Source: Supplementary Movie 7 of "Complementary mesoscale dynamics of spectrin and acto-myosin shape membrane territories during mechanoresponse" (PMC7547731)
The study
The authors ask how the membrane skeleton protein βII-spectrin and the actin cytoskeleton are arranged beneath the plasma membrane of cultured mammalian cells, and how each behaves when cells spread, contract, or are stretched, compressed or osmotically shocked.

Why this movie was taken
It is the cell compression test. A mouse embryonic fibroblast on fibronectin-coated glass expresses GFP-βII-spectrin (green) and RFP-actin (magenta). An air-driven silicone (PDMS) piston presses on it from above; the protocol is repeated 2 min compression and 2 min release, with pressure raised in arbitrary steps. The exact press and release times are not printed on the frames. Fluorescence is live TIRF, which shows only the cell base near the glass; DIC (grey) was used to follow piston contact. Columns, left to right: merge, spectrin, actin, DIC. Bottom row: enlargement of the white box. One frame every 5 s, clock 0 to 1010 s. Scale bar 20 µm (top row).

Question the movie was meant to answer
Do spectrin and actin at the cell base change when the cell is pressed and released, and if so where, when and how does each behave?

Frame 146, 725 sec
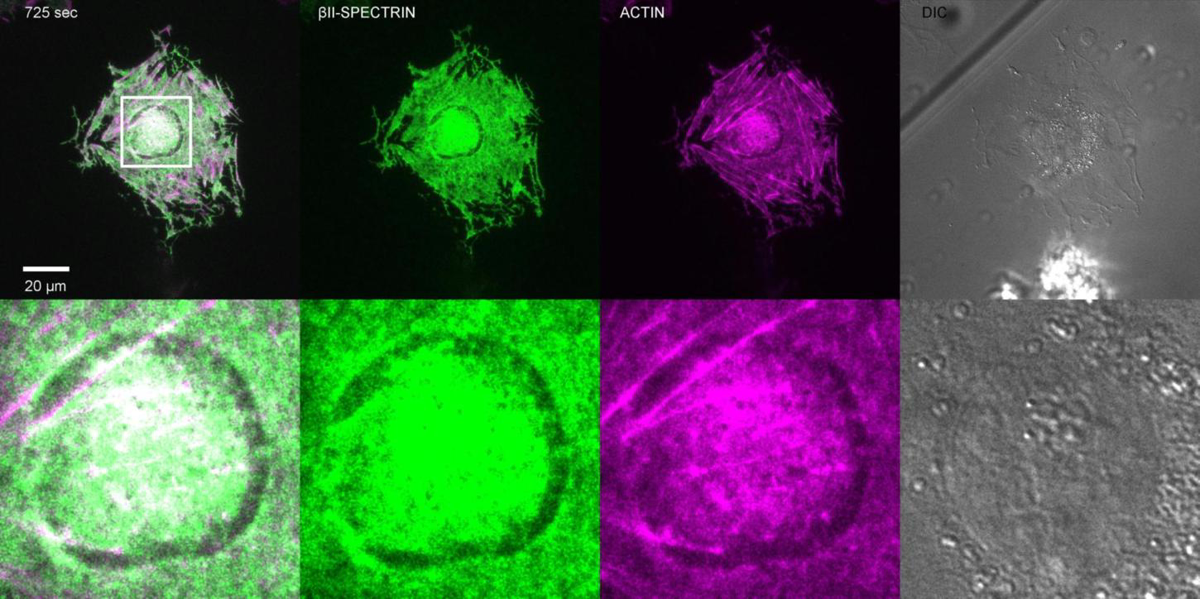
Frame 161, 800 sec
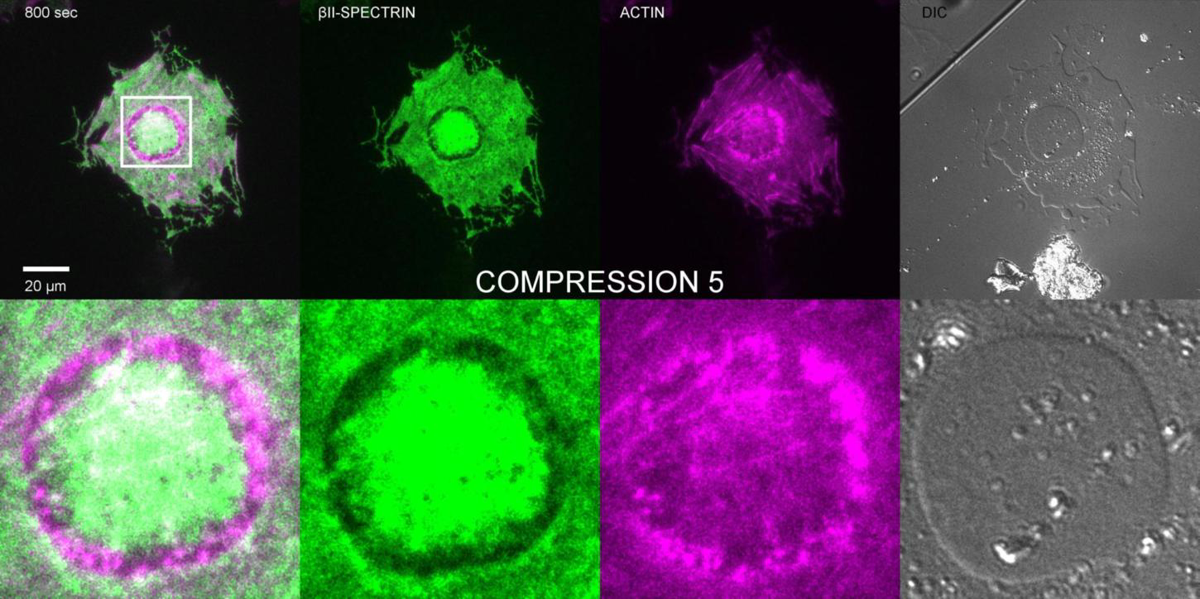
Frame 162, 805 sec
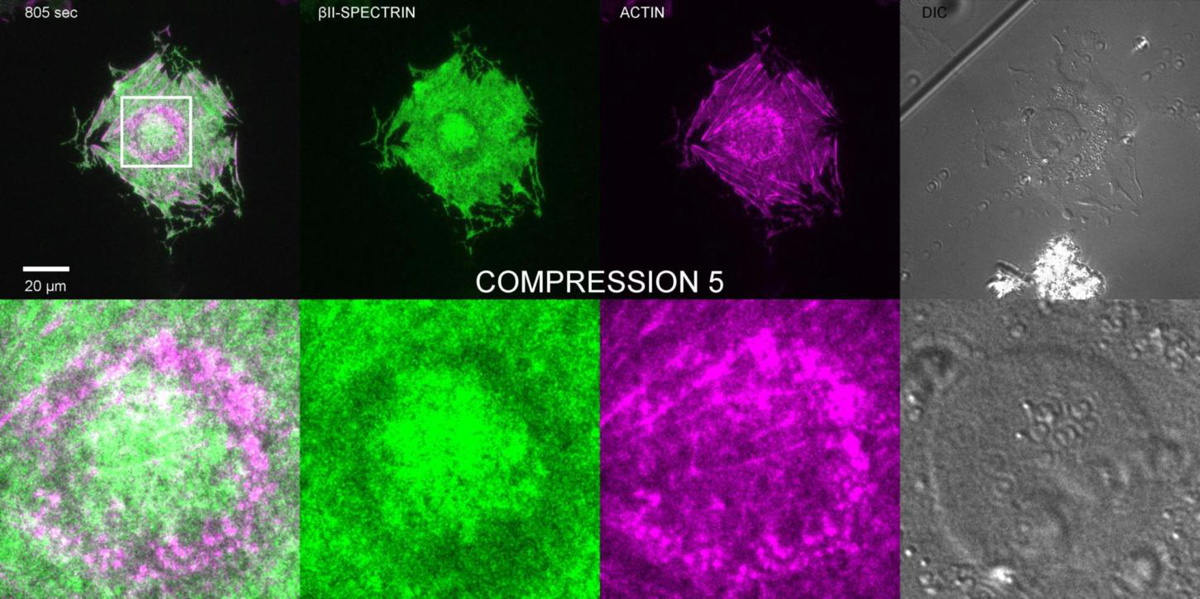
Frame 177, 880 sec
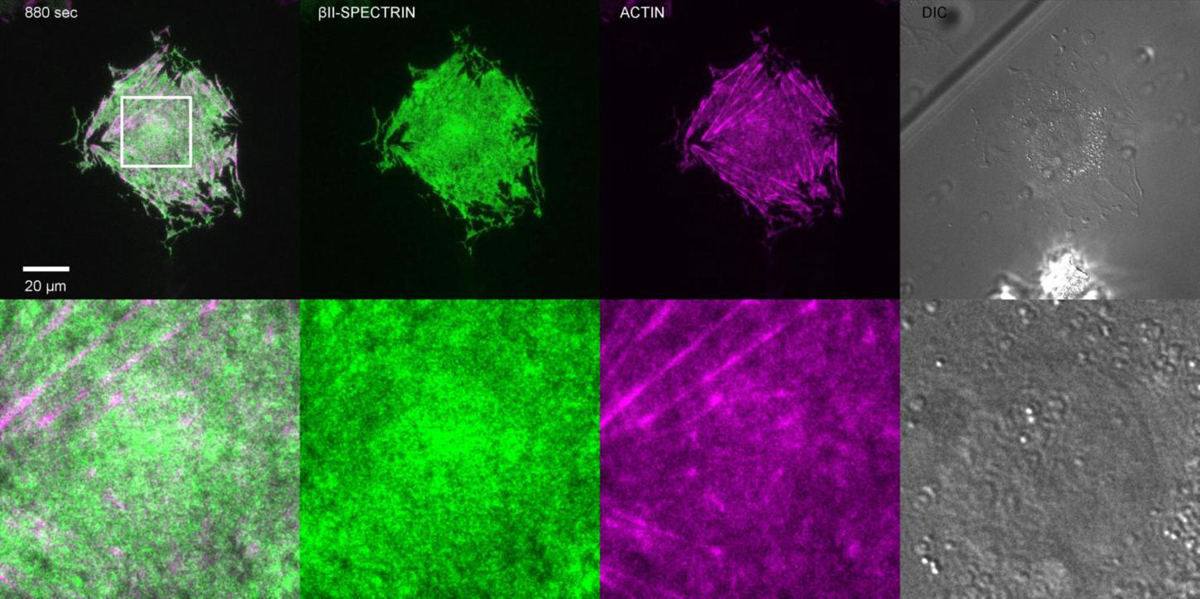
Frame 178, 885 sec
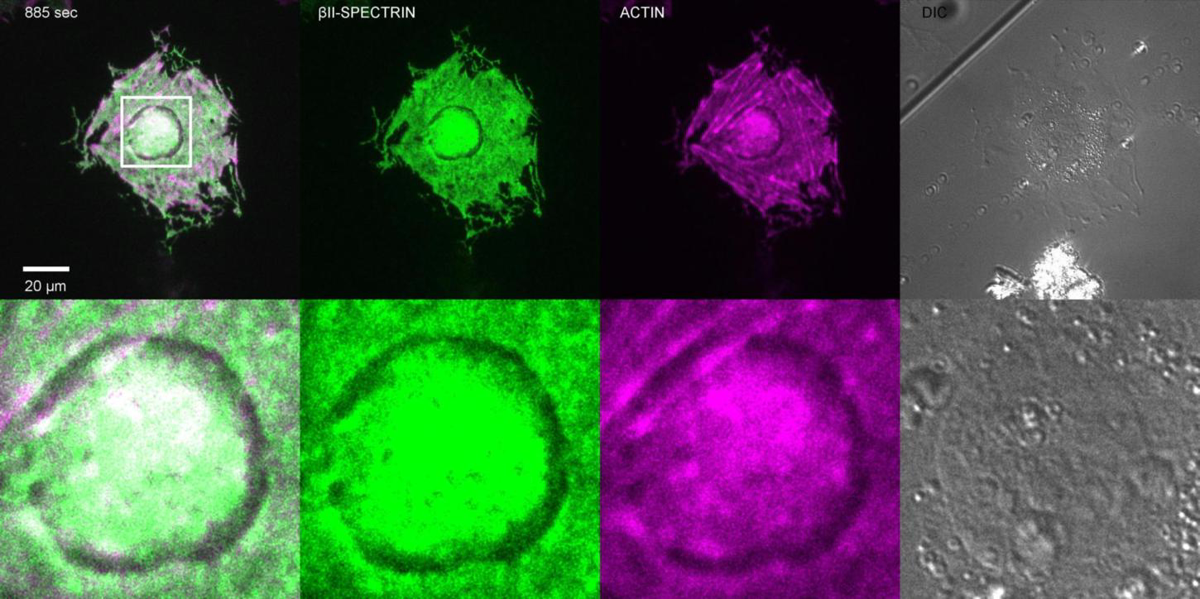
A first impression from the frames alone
The ring may be a basal bleb: membrane stripped of cortex, then re-coated by actin without spectrin. Seen: within 5 s of loading the ring is dark in both proteins (725, 885-890 s). Actin beads appear about 15-20 s later and spread across it while spectrin stays low. The notes read the dark ring as membrane lifting off the glass. A different reading is that the membrane stays near the glass but the cortex tears or peels from it under pressure squeezed out at the nuclear edge. Established: a fresh bleb starts without actin cortex and rebuilds one over tens of seconds. The shared initial loss, delay and actin-first return would all fit. Inference only, since no membrane marker is present.

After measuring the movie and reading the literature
Pressed nucleus clears spectrin; actin refills the ring
In one pressed fibroblast, a ring under the edge of the nucleus loses signal from two skeleton proteins, and actin then fills it from the outside inward while spectrin returns only on release; the source paper already reports and draws this, and the movie cannot show whether the ring is a true bleb.

The membrane-height, membrane-dye and ezrin tests that would decide between a bleb and a lifted membrane cannot be run on this movie. What follows is one cell pressed six times.

When the piston presses, the nucleus is driven toward the cell base and a narrow ring at its edge goes dark. The first reader described this correctly. In presses four to six both proteins dim early; in press six spectrin falls to 0.61 then 0.49 and actin to 0.71 then 0.65. Actin then rises to about 1.8 times its starting level while spectrin stays near half. Ring dimming followed by actin filling occurs in four of six presses and the ring is not saturated.

Actin does not reappear evenly. It rises first outside the darkest line, where spectrin is still present, and later nearer the centre in 34 of 35 angular sectors over presses three to six. In press two actin dots form with no dark ring, so stripped membrane is not required for assembly. On release 48-65% of the lost spectrin signal is back within 5 s in four of four presses, while the paper's FRAP half-times are about 32-42 s. Turnover alone is too slow for that.

One measurement goes against a cortex that survives untouched. Fine spectrin texture after release matches its earlier state less well in the ring than outside in four of four presses, clearly in two, and not in the two presses without a ring. A pair without a press also shows a smaller deficit. So some of the mesh is rearranged, which leaves more room for local tearing than I first allowed.

I infer that the cortex is mostly, not wholly, moved reversibly out of the imaged layer. Whether it is lifted with the membrane or peeled from it is untested. Early ring intensities resemble those of the authors' compression blebs at the cell edge, but that is only a resemblance.

The source paper already contains the substance. Its text reports a rim depleted of both proteins, inward actin growth on bare membrane and spectrin recoil. Fig. 7f plots it from this cell, and Fig. 9a-d draws actin filling the bare bilayer. Its membrane control favours continuity but is weak as shown. A later paper that cites it repeats the reading. A calcium-driven perinuclear rim is a less likely alternative.

I conclude that the observation is real and already published. Only the name basal bleb is new, and it is untested.

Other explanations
1. Bleb with torn cortex (stronger form of the reader's idea): about 15%. For: shared loss, delay, actin-first return, incomplete texture return, and ring values near those of the paper's edge blebs (about 0.47 spectrin, 0.83 actin, read by eye from Supp. Fig. 6H). Against: fast spectrin recovery (4 of 4), actin entering from the still-covered border (34 of 35 sectors), actin dots without a bare ring (press 2).
2. Pure lift-off plus nearby actin: within the 65% above. The authors' membrane control (Fig. 7g) speaks against it but weakly: the shown cell lacks a bright spectrin disk or crisp ring, the membrane inset is diffuse and bright, n = 2 experiments.
3. Calcium/INF2 perinuclear actin rim: about 10%. For: mechanical triggers, timing, cortical actin loss (PMC5140269). Against: actin starts outside the ring and advances inward; it fades in about 20-30 s of release. No calcium or INF2 data.
4. Actin displaces spectrin: about 5% for presses 4-6, where spectrin loss comes first; channels correlate positively at the ring (r 0.45-0.72, presses 5-6). In press 3 spectrin falls while actin rises, so it is not excluded there.
5. Focus, bleaching or display artefact: under 5%; local, reversible, repeated in 4 presses.

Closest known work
Nearest, opened: PMC7547731 (source). Same cell, ring, bare-membrane and actin-refilling model. Left as new: only the name 'basal bleb' for the ring, which is untested; my per-sector timing and texture figures are added detail.
PMC11231315 (opened): cites the source and restates 'de novo polymerization of branched actin following the displacement of spectrin induced by compressive stimuli'.
PMC5140269 (opened): stress-triggered calcium-driven perinuclear actin with cortical loss; actin at the endoplasmic reticulum, no basal inward front.
PMC6056535 (opened): spectrin-associated abLIM1 prevents tension-driven blebbing; no compression ring. Cites Charras 2006 on actin re-forming in blebs, not opened.
PMC10569792 (abstract only): membrane evaginations trigger an actin burst; different scale and stimulus.

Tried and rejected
My first wording that the spectrin sheet survives intact: withdrawn after the sector bootstrap.
My first wording 'two thirds recovered in 5 s': true of press 5 only; range is 48-65%.
Log-log slope as a test of pure lift-off: 0.55-0.69 (least squares), 0.75-0.87 (total least squares), so fit-dependent and indecisive; the slope in a check included saturated pixels and was dropped.
Non-nuclear dark spots as a replicate: no more numerous than bright control spots, and the one repeated spot already had raised actin in its first measured pressed frame.
Actin beads locally excluding spectrin: correlation is positive instead.
Membrane control: judged by eye on a small figure.

